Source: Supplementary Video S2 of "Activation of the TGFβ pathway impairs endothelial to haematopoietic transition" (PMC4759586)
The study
The authors differentiate mouse embryonic stem cells in culture to study how blood progenitors form from endothelial cells, and test what switching TGFβ signalling on (TGFβ2) or off (the inhibitor SB431542) does to this process.

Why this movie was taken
It is the vehicle control. Cells carrying both an endothelial marker (VE-Cadherin) and a blood marker (CD41), called Pre-HPC, were sorted by flow cytometry and re-plated on gelatin in haemogenic endothelium medium with DMSO, the solvent of SB431542. Companion movies show plain medium, TGFβ2 and SB431542. Single panel, phase contrast (IncuCyte), no fluorescent marker; grey levels show only cell shape and optical density. One image every 15 min; the legend says 64 h, but 241 frames at this interval would span about 60 h, so the exact time range is unsure. No clock is printed. Scale bar 200 µm.

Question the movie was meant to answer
How do the shape, attachment and number of the sorted cells behave over about two and a half days in the vehicle control?

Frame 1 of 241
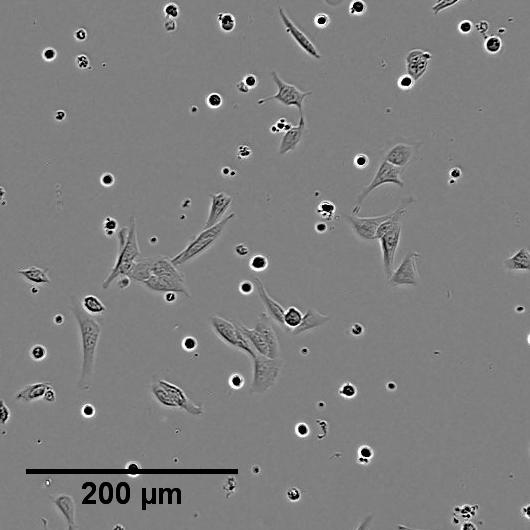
These are mouse Pre-HPCs, cells caught partway through the endothelial to haematopoietic transition: they still carry VE-Cadherin, the adhesion protein of endothelial junctions, but already display the early blood marker CD41. In other work, haemogenic endothelial cells making this switch turn on Runx1, dismantle their junctions and matrix attachments, round up and release as blood progenitors. TGFβ can act on this through its receptor ALK5 and Smad2/3, which SB431542 blocks. Here the cells receive only DMSO, so their behaviour sets the baseline for the drug and shows whether they continue toward blood, stay attached or die.

The sorted population is already mixed in shape. Many cells have gripped the gelatin and spread into thin spindles or polygons, several touching in small groups, so they have probably had hours to attach since plating. Others are compact and refractile but still elongated, one sitting against a spread cell, and could be either rounding up or still flattening. Numerous small, round, bright-edged cells lie mostly alone; these may be blood-like cells, cells that never attached or dying cells, which one frame cannot separate. Clumps of granular fragments suggest some cells have died, probably from sorting and replating. The sparse plating leaves ample room for migration and growth.

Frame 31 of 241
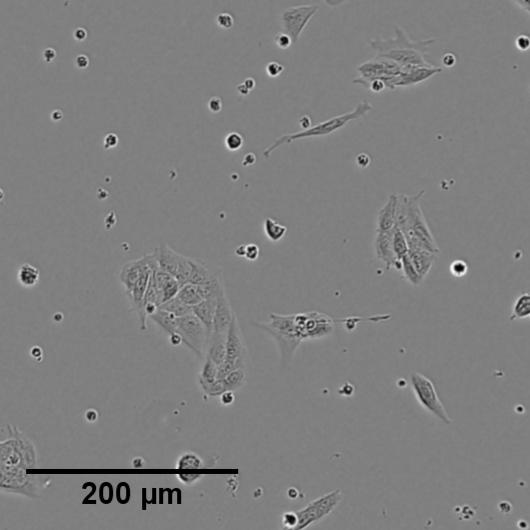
Over about 7.5 hours, the attached cells behave more like endothelium than like cells leaving it: they spread, migrate and gather into cohesive sheets. The two neighbouring groups touched, joined, partly separated and joined again, ending as one island of closely packed polygonal cells, while the chain to their right compacted into a second island. These reversible contacts suggest junctions are still being remodelled, plausibly through VE-Cadherin, though phase contrast cannot show it. The islands hold more cells than the groups that built them, so division probably contributes alongside recruitment.

Many small round cells neither spread nor moved, and became smaller and more granular. This makes dying or never-attached cells likelier than blood progenitors for those, although some halo loss may be focus. One spread cell now carries several round bodies, perhaps engulfed remains or just debris stuck to it. A few compact, refractile cells persist, but the islands show no widespread rounding or release.

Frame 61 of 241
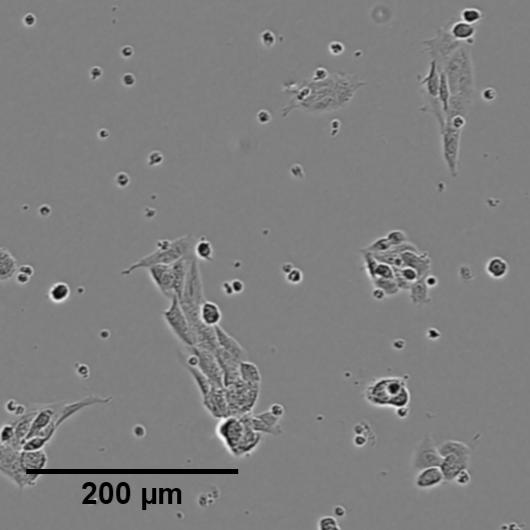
The attached cells now cycle between spread and contracted states, so this looks like dynamic remodelling of cohesive groups rather than steady conversion to free blood cells. The large island flattened, stretched toward cells below it, joined them, and narrowed into a band. Rounded cells appeared at its edge early on, but soon afterwards it was flat again. Division probably explains some of this rounding, though release between frames is possible: below the island, one rounded cell showed a cleavage-like line across its middle about 1.5 h in, but looked single again half an hour later, so a completed division is not shown. The smaller island went from sheet to refractile cells, back to spread spindles, and now forms a tight cluster.

Rounding at a group's edge is therefore poor evidence of emergence: the two refractile cells above the upper group came in from outside. Near the lower right, about four cells now sit where fewer did, suggesting division or recruitment. The cell carrying round bodies migrated, spread, then contracted late; mitosis, detachment and death all remain possible. A transient cluster of small bodies between the islands may reflect apoptosis. Most small round bodies remain inert.

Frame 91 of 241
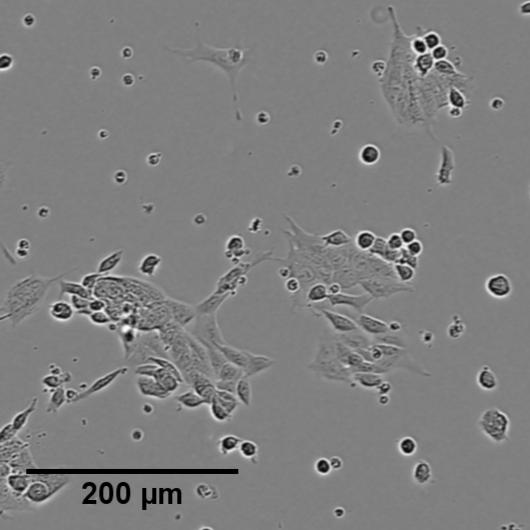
The culture now seems to be making two populations: a growing adherent layer and more compact cells that hold to it loosely. Through the first half of this 7.5 h, the groups mainly stretched, contracted and exchanged contacts. At about 4.5–5 h a thin chain of spindle cells briefly bridged the top and middle groups; as it broke, three compact cells stood at its upper end within 15 minutes, so spindle cells can probably round up that fast. Later, both groups spread into broad sheets, and grape-like clusters of small, round, refractile cells gathered at their edges.

Such clusters, along with more large, bright free cells, fit blood progenitors rounding up and releasing better than earlier rounding did. Mitosis, or blood-like cells dividing in place, could also produce them, and without CD41 or VE-Cadherin signal their identity is a guess. The large island also gained compact cells, while a dark, vesicle-bearing body within it, and a scatter of fragments beside it, suggest some death.

The contracted cell at lower right stayed compact for more than three hours, while spindle cells from a neighbouring group moved in beside it; together they then spread into a multicellular patch. That contraction was therefore not death, and recruitment clearly helped build the patch. Most of the smallest round bodies stay inert.

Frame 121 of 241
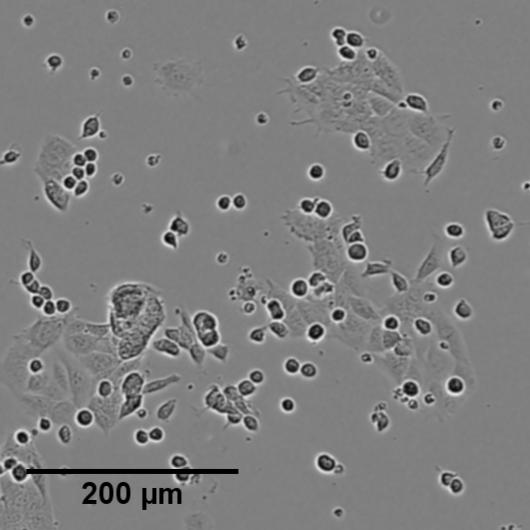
The culture now leans clearly toward compact, loosely held cells, while a flat adherent layer persists beneath and beside them. The large island lost cohesion on its right side: what had been a sheet became chains of spindle and rounded cells, then separate clusters. With many more bright round cells on and around every group, roughly twice as many as 7.5 h ago, this fits continued progress toward blood under DMSO, probably with weakened junctions and matrix adhesion. Migration from outside could add to it.

Division also swells the round population: at least two isolated, large round cells were each replaced within 15 minutes by two smaller, touching cells of similar size. Many other cells sit in equal-sized pairs, and a tight cluster beside a spread cell at far left holds about seven. Endothelial-like behaviour has not ended: the two middle groups merged and spread, the upper group enlarged, and the lone cell above flattened but stayed attached. The large island's granular part contracted into a dense mound from about mid-interval and has not re-spread, perhaps a cell aggregate under tension. A blebbed, fragmented body between the islands suggests ongoing death.

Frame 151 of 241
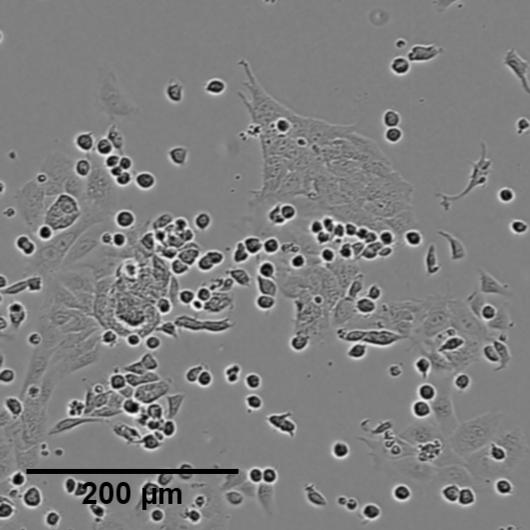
The culture is now expanding its compact, loosely held cells without using up the adherent layer. Round refractile cells are more numerous, and they concentrate along the margins of the sheets: a row has built up below the upper sheet, and others ring the granular mound. Division contributes directly: at least three isolated round cells were each replaced within 15 minutes by two smaller, touching cells, and many others sit in equal-sized pairs. New release from the endothelium may add to this. Their changing positions suggest weak adhesion or motility, though identity still needs CD41 and VE-Cadherin.

The mound was not permanently contracted: it flattened into a broad granular sheet by mid-interval, then partly condensed again late, supporting reversible actomyosin tension over irreversible collapse. The upper group stayed cohesive and sent out a long protrusion, while the left-hand patch spread and joined the large island. Two elongated refractile bodies at the end may be contracted strands of cells. Fragment clusters on spread cells at lower right suggest continuing death, possibly with engulfment.

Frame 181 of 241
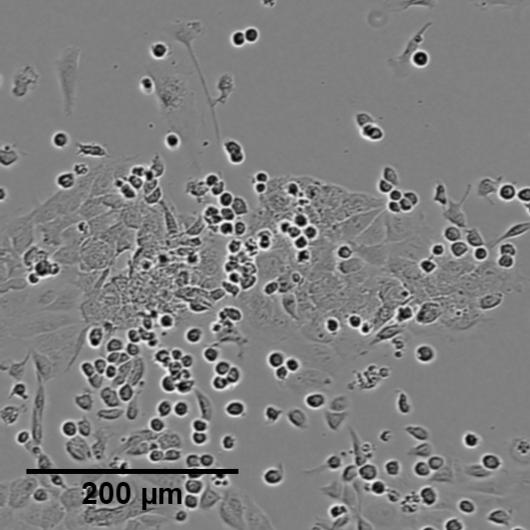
The two populations are now growing together: the adherent cells have consolidated into an almost continuous layer, while compact round cells keep accumulating on it and around it. The upper sheet kept its long protrusion until mid-interval, then pulled it in and merged with the middle group. The granular mound flattened early and stayed broad, and its sheet advanced toward this merged layer, so endothelial-like cohesion and spreading still persist under DMSO.

Round cells gathered early in the gap between the sheets, packed into tight clusters, then spread along the closing seam by the end, with others lying over the sheets. Fresh release and gathering of motile cells could each contribute, and some division is clear: above the sheets, a large round cell that had stayed single for 45 minutes gave way in the last frame to two smaller, touching cells. The elongated refractile body beside the mound soon gave way to separate spindle cells, supporting a reversibly contracted strand. At the top, a cell trails a process about 100 µm long, probably a stretched tail left by migration. Persistent fragment clusters suggest death continues, but the compact population outpaces it.

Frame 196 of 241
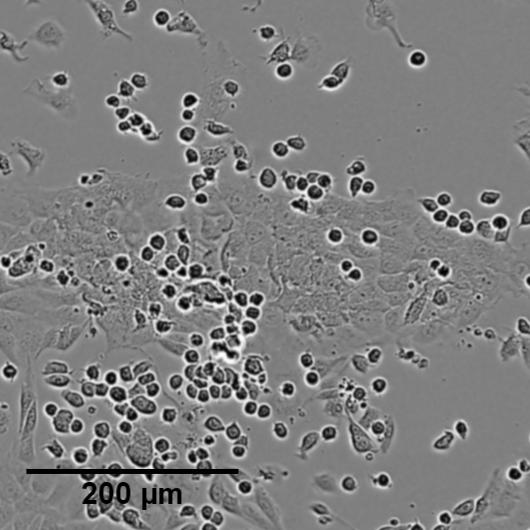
The adherent cells have now completed their merger, and the compact cells are mostly re-sorting around them. The seam between the two sheets has largely closed, the granular mound has flattened further, and flat cells form one broad layer. Endothelial-like spreading therefore persists under DMSO, although shape alone cannot show that these cells remain endothelial.

The round cells that lay over the right-hand sheet largely scattered, leaving it fairly bare, while others lined its upper margin and packed below the former seam. Clusters there formed, loosened and reformed within an hour or so, and some cells piled up out of focus. Such rapid exchange favours motile, weakly adherent cells, as expected of blood progenitors, though medium movement could shift loose ones. Their number rises only modestly, so rearrangement explains much of the local crowding.

The long trailing process at the top shortened within 30 minutes, its tip rounding, as its cell moved on out of view, supporting a migration tail being retracted. Fragment clusters appeared among packed cells, so death continues within the expanding population.

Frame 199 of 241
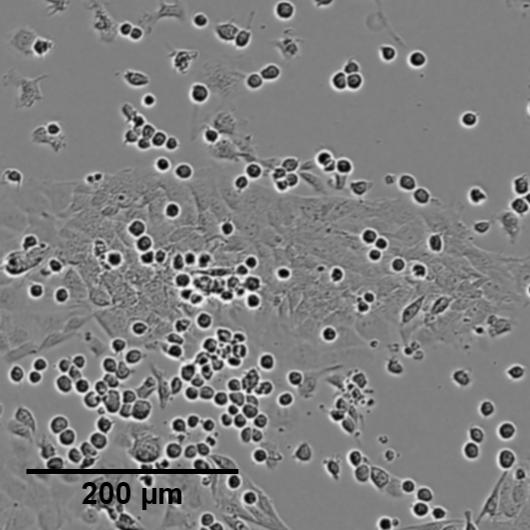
Over these 45 minutes the compact cells keep exchanging neighbours on a nearly unchanged adherent layer, so this is mainly motility rather than a new wave of release. The row along the layer's upper right margin broke into pairs and singles, the piled cells below the former seam loosened into a flatter group, and others gathered around the refractile strand above. Some cells stayed nearly fixed, including a lone round one near the top and a small doublet at the layer's edge, which makes a general medium current unlikely and favours active, weakly adherent migration.

Adherent cells outside the sheet can also move quickly: between the lower clusters, a long spindle appeared within 15 minutes, then flattened or left, and a shorter one now stands there. At lower right, the spread cells beside the fragments lost their flat shape as the debris cluster grew, probably through contraction and continuing death. A tail-like process is present at the top, but well over 100 µm from the earlier one, so a different adherent cell probably made it.

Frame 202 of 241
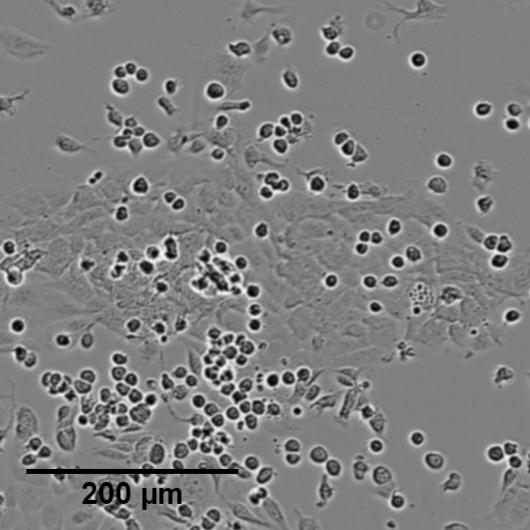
The compact cells are still trading neighbours without clearly increasing in number, while adherent cells change shape within a frame or two. Below the left cluster, a contracted, granular cell gave way to a fan of flat, tapering cells, probably by renewed matrix adhesion and actin-driven spreading, with neighbours perhaps joining. The lone round cell and the small doublet near the top stayed put again, so local motility still explains the reshuffling better than flow.

On the right-hand sheet, two spindle-shaped cells stayed intact for 15 minutes, then gave way to a ball of small vesicles beside a dark, granular cell. That speed fits apoptotic blebbing and fragmentation, though a vesicle-filled phagocyte is possible. The earlier reading of contraction and continuing death at lower right needs softening: elongated cells have spread there again and most debris is gone, whether dispersed or engulfed. At the top, a branched adherent cell has moved into view beside the tail, making it the likely owner of that process.

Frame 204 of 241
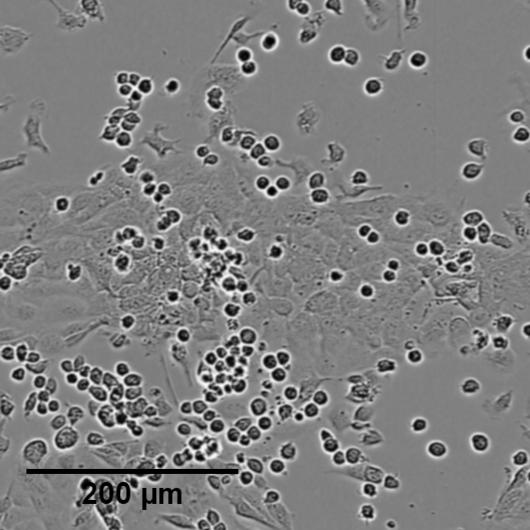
The compact cells keep gathering and loosening in local clusters, with no clear rise in number over these 30 minutes. Below the former seam, a pile formed briefly and then settled into a rounder cluster, while the pile over the old granular mound stayed dense for 15 minutes before flattening. Weak, reversible contacts between motile cells would explain this; the lone round cell and small doublet near the top still have not moved.

The vesicle ball on the right-hand sheet was gone within 15 minutes, with scattered granules nearby. This favours apoptotic breakup, although a motile phagocyte remains possible. By the end, bright fragments lie among round cells there, so engulfment could follow.

Adherent cells remain changeable: at lower right a granular, refractile clump replaces the elongated cells, while the flat fan below the left cluster persists. Beside it, two large granular cells have rounded; contraction, mitotic entry or a phagocytic state could each explain them.

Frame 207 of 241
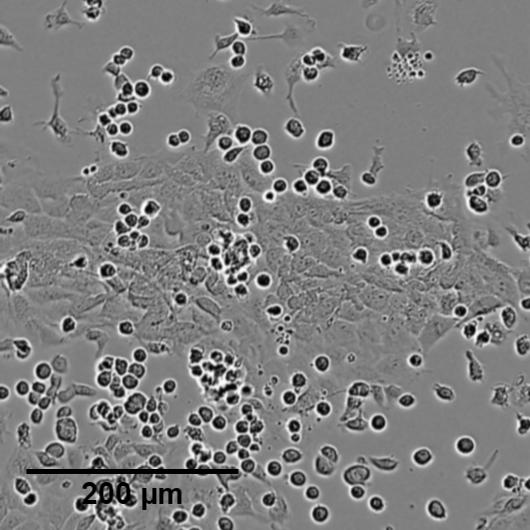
The compact cells keep forming and dissolving contacts, while one of them near the top dies. This round cell sat intact for at least 15 minutes, became a cluster of blebs, and by the end had broken into dozens of small vesicles on the same spot beside a granular flat cell. Such stepwise breakup fits apoptosis, in which caspase-driven contraction blebs and fragments the cell.

It is the lone cell I used as evidence against flow; it may have been stuck or dying, so that argument is weaker. The small doublet also shifted, by about 10 µm toward the bare area, so it was held loosely rather than fixed.

The left cluster loosened and then split into smaller clumps, while the pile below the former seam stretched out before rounding up again, without a clear rise in number. The clump at lower right gave way to elongated and flat cells, supporting reversible contraction there. One large granular cell remains undivided by the left cluster, so mitotic entry is still unproven.

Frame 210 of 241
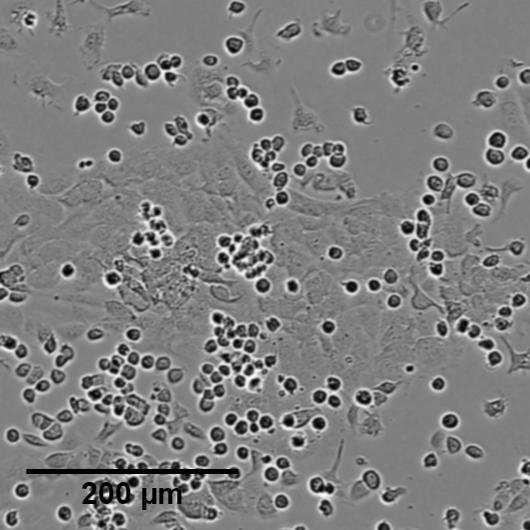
The compact cells are turning over their contacts faster than they are increasing in number, and one pile has come apart without its cells leaving. Below the former seam, the stacked, refractile pile loosened within 15 to 30 minutes and now lies as a flatter, elongated group of separable cells. A tight pack beneath it formed and dispersed within half an hour, while the pile over the old mound held. Such different behaviour among neighbours fits weak, reversible adhesion and motility better than a uniform current. The small doublet stayed put again, but its bodies are so small that it may be stuck debris, making it weaker evidence against flow than I implied.

Near the top, the apoptotic vesicles drew together within 15 minutes, then came to lie as a compact, dark mass against the granular flat cell; efferocytosis is plausible, though internalisation is not shown. In the left cluster, a large cell gave way to two closely apposed cells, possibly division, although overlap could look the same.

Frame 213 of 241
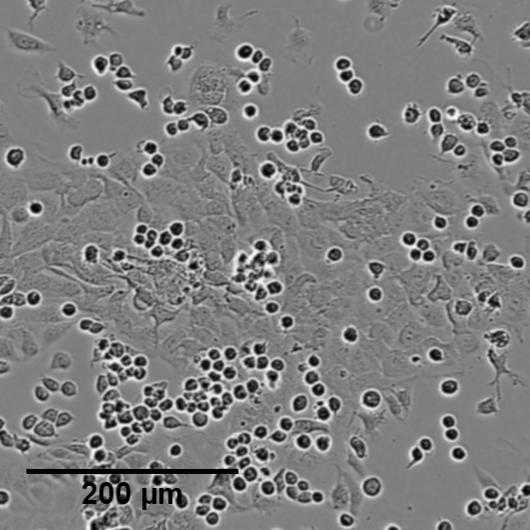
The compact cells are aggregating more extensively, with no clear rise in number. The group below the former seam first divided into an upper and a lower pack, which then drew together. Meanwhile the loose left cluster tightened into dense clumps, one almost reaching that group. Two packs at the upper sheet margin instead fused within 15 minutes, then separated again, with refractile cells now farther onto the sheet. Opposite behaviours in neighbouring groups fit motile cells making weak, short-lived contacts; tightening through stronger cell-cell adhesion is possible, but probably temporary.

The pile over the old mound stretched out and then became compact again, while the sheet beneath stayed broad. The small doublet still has not moved as round cells came and went beside it, supporting stuck debris.

Near the top, a dark, granular compact body now lies apart from the flat cell, so my efferocytosis suggestion is weaker, unless this body is itself a motile phagocyte. At lower right, a refractile, fragment-bearing clump has returned, through contraction, death or both.

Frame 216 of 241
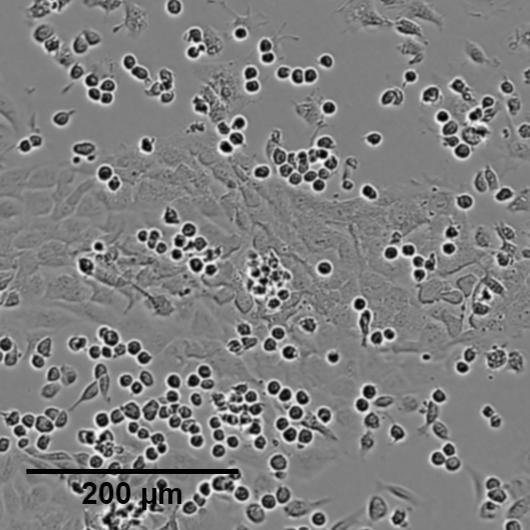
The compact cells' aggregation has largely reversed, supporting weak, short-lived adhesion. Below the former seam, the packs linked within 15 minutes into a band reaching the left cluster, stayed connected for another frame, then broke into strings, small groups and one remaining pile, with no clear rise in number. At the upper sheet margin the opposite happened: two packs fused and are still together, so contacts are probably controlled locally rather than by a culture-wide change in adhesion.

On the right-hand sheet, a very bright round cell appeared for one frame, and two small cells now sit close by; division is possible, but so is a loose cell passing above others. The small doublet's bodies now lie apart beneath an oval cell, as expected if debris was nudged.

Near the top, the flat granular cell became ragged, with a dark body and fragments alongside; death or phagocytosis could explain this. At lower right, the fragment-bearing clump gave way to a rounded, vesicle-filled body, again either dying or phagocytic.

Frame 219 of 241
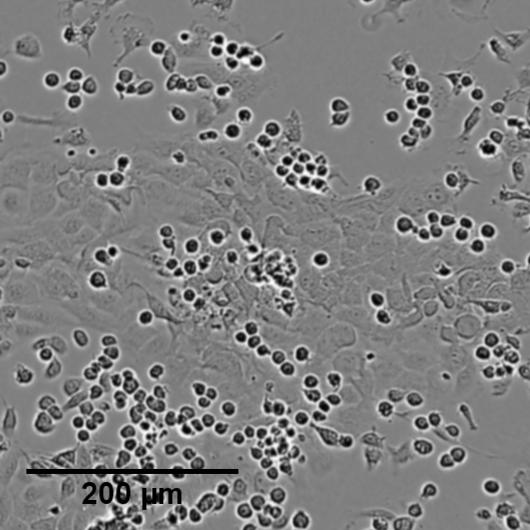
The compact cells are again rearranging without a clear rise in number, while a patch of vesicles on the adherent layer signals fresh local death or phagocytosis. Between the left group and the pile over the old mound, granules appeared within 15 minutes, spread over a broad flat area by the next frame, and now include coarser vesicles and pale bodies, with round cells beside them. A disintegrating cell would explain this, but so would a flat, vacuole-rich phagocyte; its persistence over three frames rules out a passing focus flicker.

At the upper sheet margin, the fused pack stretched into two lobes, then closed into a tight cluster of about a dozen cells, so that fusion was less stable than I suggested. Round cells also lined up in a chain on the right-hand sheet. Below the former seam, two packs linked and parted again. At lower right, compact cells now occupy the site of the vesicle-filled body, whose fate is unclear.

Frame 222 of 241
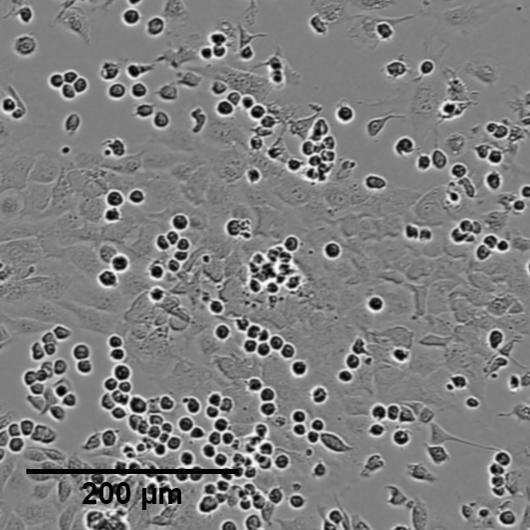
The flat cell at the vesicle patch now looks more alive than disintegrating. Its coarse granules thinned over the first 30 minutes, and a broad cell with a curved edge, folds and internal vesicles now spreads there. Actin-driven spreading by a phagocytic or vacuole-rich cell fits this better than the local death I suggested, though some granules still lie scattered toward the mound, and a neighbour may have covered the remains.

The compact cells keep reshuffling without a clear rise in number. Below the former seam, the packs joined within 15 minutes into a cobblestone-like group, then opened into chains and singles. The cluster at the upper sheet margin loosened, split and became a narrower pack beside flat cells. The pile over the mound changed shape but stayed together, again pointing to locally controlled, weak adhesion. Both bodies of the small doublet remain, but they moved from about 20 to 40 µm apart, so moving cells or the layer's edge probably carried them. A blebbed cell now touches one of them without having taken it up.

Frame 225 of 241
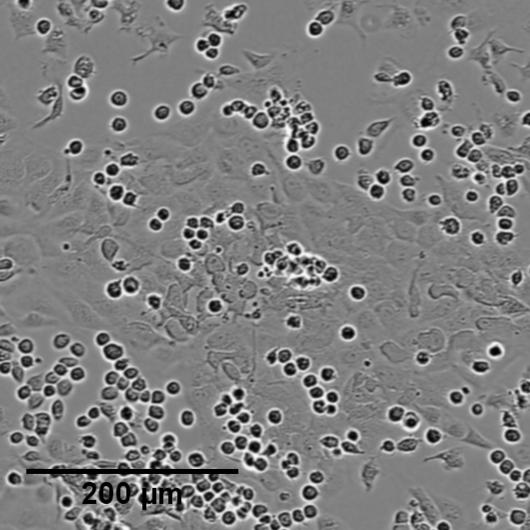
The compact cells are spreading out again without a clear rise in number, as brief clusters resolve into strings. Below the former seam, a tight pack formed within 15 minutes, opened by the next frame into a curved chain around a clearing, and now lies as two columns with the gap between them. Others gathered along the right edge of the sheet. Weak, quickly broken contacts between motile cells still explain this best.

The pile over the mound became dense and very refractile for one frame, then lengthened and flattened, probably by stacking and unstacking over a layer that stayed broad. At the upper sheet margin, the pack re-formed into an arc that now includes bodies smaller than the intact cells, possibly apoptotic fragments.

At the vesicle patch, shifting curved edges now outline several flat cells, and similar edges appear on the right-hand sheet. A single phagocyte therefore looks less likely than I suggested; several thin, ruffling cells, perhaps macrophage-like or simply adherent, fit better.

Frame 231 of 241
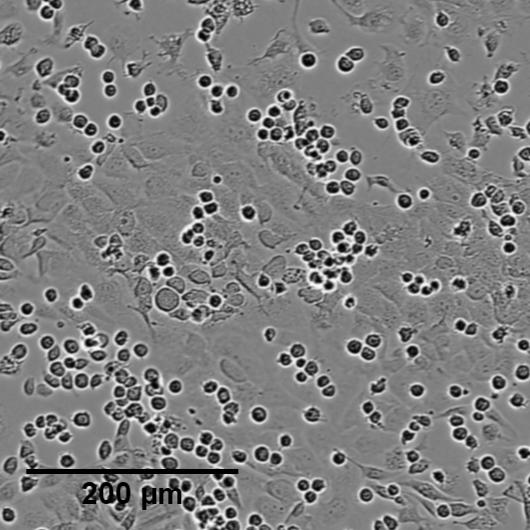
The flat cells at the old vesicle patch are changing shape together, while compact cells keep trading neighbours without a clear rise in number. Faint oval outlines came and went there for the first hour; in the last two frames one sharpened into a circle about 20 µm across, now ringed by other outlined cells and a few round ones. Thin cells doming up as they loosen from the substrate would explain this, but a large vacuole or a cell lying over its neighbours could look similar.

Below the former seam, the columns broke up, re-formed as short rows and scattered again. The upper-margin pack lengthened into a diagonal band made mostly of intact cells, so the small bodies I called possible apoptotic fragments were probably largely overlapping cells. The pile over the mound loosened enough to show separate cells, yet held together.

Beside the left group, granules appeared from mid-interval and now form a small vesicle cluster, probably a cell breaking up by apoptosis, though its source is not traceable.

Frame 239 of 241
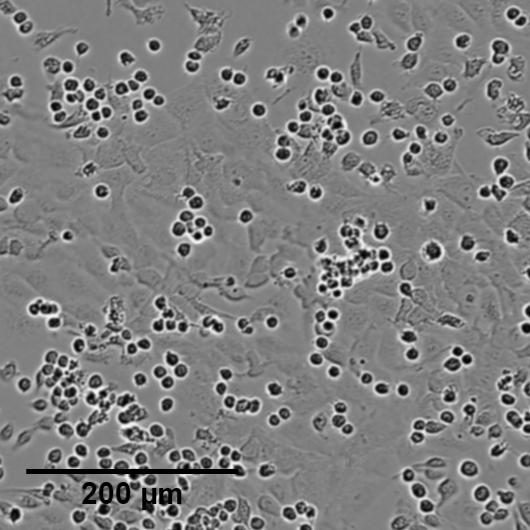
The compact cells are still regrouping on a broad, persistent adherent layer, with no clear rise in number. The left group drew out within 30 to 45 minutes into a curved band bordering a bare area, held that line for about half an hour, then collapsed into dense clumps. Weak contacts between motile cells explain this, perhaps with the underlying adherent cells guiding them. Small, irregular bodies now lie among intact cells in those clumps, so some cells are probably dying, although stacking out of focus could look similar.

Round cells gathered early into loose groups above the left sheet and stayed there, plausibly through local recruitment. The pile over the old mound remained compact, then stretched late as a string of cells trailed below it.

The sharp circle among the flat cells vanished within 15 minutes, and a similar outline recurred briefly. A stable vacuole is therefore less likely than transient doming or overlap. On the right-hand sheet, a large round cell persists undivided; mitotic rounding is only a guess.

